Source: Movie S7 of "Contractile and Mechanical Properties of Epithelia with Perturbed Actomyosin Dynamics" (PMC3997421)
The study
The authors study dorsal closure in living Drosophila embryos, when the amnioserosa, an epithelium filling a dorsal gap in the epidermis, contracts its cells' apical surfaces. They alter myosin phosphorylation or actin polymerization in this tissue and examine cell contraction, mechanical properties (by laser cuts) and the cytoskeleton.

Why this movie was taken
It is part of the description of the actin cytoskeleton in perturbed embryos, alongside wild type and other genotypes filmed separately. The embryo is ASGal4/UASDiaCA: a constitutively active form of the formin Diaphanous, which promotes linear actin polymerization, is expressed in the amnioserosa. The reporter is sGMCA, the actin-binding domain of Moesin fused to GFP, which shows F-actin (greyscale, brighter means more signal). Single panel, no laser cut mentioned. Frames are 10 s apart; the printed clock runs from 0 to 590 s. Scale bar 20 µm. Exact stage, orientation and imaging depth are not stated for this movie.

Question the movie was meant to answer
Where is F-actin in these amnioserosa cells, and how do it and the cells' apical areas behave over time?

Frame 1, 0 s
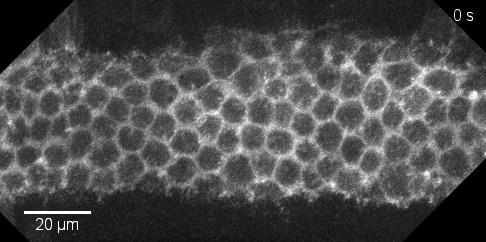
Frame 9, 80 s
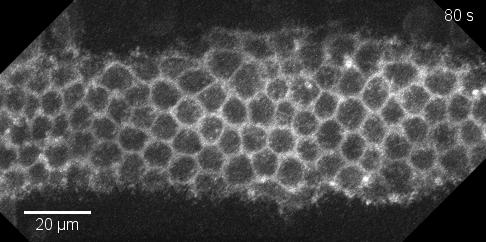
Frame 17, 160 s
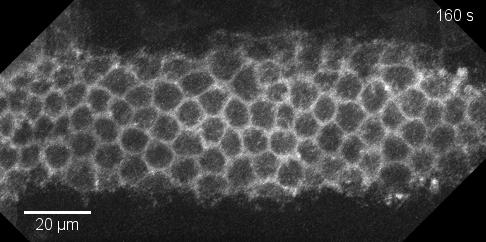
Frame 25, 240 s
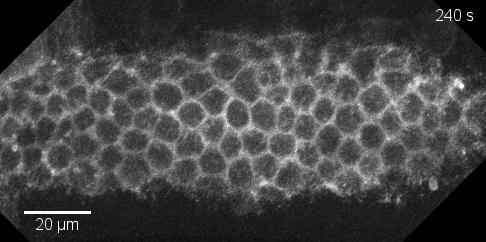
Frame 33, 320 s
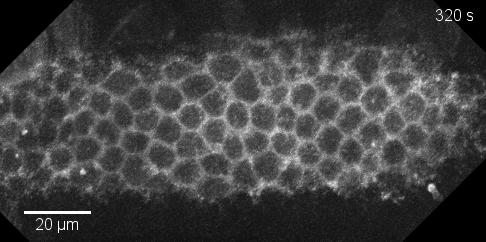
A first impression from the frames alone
A persistent actin shell of about 3 µm repeatedly opens, stretches, grows tails and compacts. Seen: a faint ring-like spot is already at this margin in the first 80-110 s. It brightens, is a hollow shell at about 210-300 s, a head with a tail at 320-330 s, elongated at 370-380 s, round and hollow at 420-430 s, open and stretched at 500-530 s, round again at 550 s, compact at 560-570 s and tailed at 590 s. Whether the first faint spot is the same body is uncertain. Inference: it looks like an enclosed body with its own active cortex. An extruded cell fragment, an apoptotic body, a large bleb on a stalk or a fragment being handled by a haemocyte are all possible. Its repeated shape changes contrast with the quiet apices beside it, so contractility may not be lost where the cortex is free of neighbours.

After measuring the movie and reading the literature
A lone fly-tissue bleb that seems to re-bleb
One bubble about 3 µm wide at the edge of an embryonic fly tissue bulges on one side, gains an actin coat and shrinks to a bright ball several times in about 8 minutes, which looks like ordinary blebbing repeated in one place; it was seen once.

Not tested, and needed: membrane, myosin, caspase and haemocyte labels on this body, z-stacks, and a second embryo of this genotype. The result below is one body in one embryo.

When a bleb forms, membrane balloons out with little actin, gains an actin coat, and shrinks as the coat contracts. The question was whether the small shape-changing body in this movie is something rarer.

The body is real. It can be followed from about 110 s to the end, and a spot linker holds it far longer than any other spot in the movie. As a round shell it is just over 3 µm wide, and nearly 6 µm when stretched. The first reader's descriptions match well. 'Outside the margin' partly reflects in-focus tissue withdrawing around it.

The sequence is that of a bleb. A compact ball at 140 s grows a dim lobe, becomes a shell by 210-250 s and a small ring at 260 s. A dim tail appears at 300 s; by 350 s the mass sits in the former tail. Another lobe emerges elsewhere at 360-390 s, an even shell follows at 410-440 s, and it is compact at 570 s and lobed at 580-590 s. Profiles support four of about five rounds, irregularly spaced at 60-150 s; no period is claimed. Retraction over 1-2 min is stated for blebs elsewhere.

Comparisons: small rings collapse to dots within about 10-30 s at five of six hand-picked sites in the same movie. Similar shells, crescents and dots fill the activated-myosin-kinase actin movie, where the authors invoke bleb contraction. Wild type has 1.2 spots per frame, against 9.0 here and 100 there, one embryo each. Serial re-blebbing of a single body was not demonstrated in any other movie; that measurement failed.

Several measurements weaken the reading. Brightness asymmetry marks only three of five rounds and misses the last lobe. Total signal dips at 340 s, so part of the head-to-tail exchange may be focus. Area and signal correlate with falling tissue sharpness. Vertical movement follows the tissue overall, but weakly frame to frame (all). Long-lived spots also occur in the kinase movie. An extruded fragment that still blebs is not excluded; a haemocyte is unlikely by size.

An active cortex is a reasonable inference, not a demonstration. That contractility survives specifically where neighbours are absent is not supported: ring-to-dot events occur within the sheet, and the paper reports dynamic medial actin and myosin foci there. The paper mentions blebs for another genotype only. What remains is one long-lived example of a known process: low interest.

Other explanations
1. Detached apoptotic or extruded fragment that still blebs (about 30%; compatible with the bleb mechanism). For: long life, isolation on the dark side. Against: follows tissue y overall (though weakly frame to frame), stays within a few µm. Not excluded; no marker.
2. Haemocyte or its phagosome (about 5%). Against: about 3 µm, rounded lobes, no larger cell or net migration seen. No haemocyte label.
3. Several unrelated blebs entering the plane in turn (about 12% overall; about 30% for 480-540 s). For: unknown depth, 10 s sampling, tissue overlap, signal dip at 340 s. Against: continuous position and gradual shape change, especially 290-330 and 350-440 s.
4. Focus, drift, bleaching or display alone (about 5%). For: correlations with sharpness, clipping. Against: lobes point in different directions, changes are irregular while tissue sharpness falls steadily, no repeated frames.
5. Inert debris turned by flow (about 5%). For: rotation could mimic head/tail exchange. Against: an uneven body becomes an even, brighter shell by 430 s.

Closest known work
Nearest: PMC3997421 (opened, same paper): ctMLCK actin foci linked to bleb contraction. Same structures; different genotype; no serial record of one body.
PMC3989058 (opened, passages): review; a growing bleb lacks F-actin, a cortex assembles, and its contraction can drive retraction. Same sequence; migrating cells.
PMC4632591 (opened, passages): blebbing as oscillatory, cortex retracted over 1-2 min, then the process begins again. Similar time scale to the 60-150 s intervals; a model, not amnioserosa. This already covers repeated blebbing in general.
PMC12402285 (opened at keywords): delaminating amnioserosa cells ingress and fragment, up to 30 min, with a caspase reporter; bears on the fragment rival; no bleb match.
PMC4718732, PMC9102720, PMC3992947 (opened at keywords): dorsal closure with crumbs, formins or activated Dia; no bleb match.
Abstracts only: PMC4328143, PMC4522647.
Left as new: one example in a DiaCA embryo of a body that re-blebs in changing directions for about 8 min.

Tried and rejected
First tracker locked onto a neighbouring spot before 180 s and was discarded there. Fixed-threshold area merged with tissue before 120 s and at 470-560 s (false 15-21 µm²); the local-background version under-measures at 440-520 s. So area gives no period and none is claimed. Hollowness ratio was noisy. The area/intensity cycle of a S9 margin body failed because neighbours merged (16-39 µm²), so S9 similarity rests on viewing. S9 spot tracks reach 44 frames, so long life is not specific to this body. The asymmetry score missed the 580-590 s lobe.

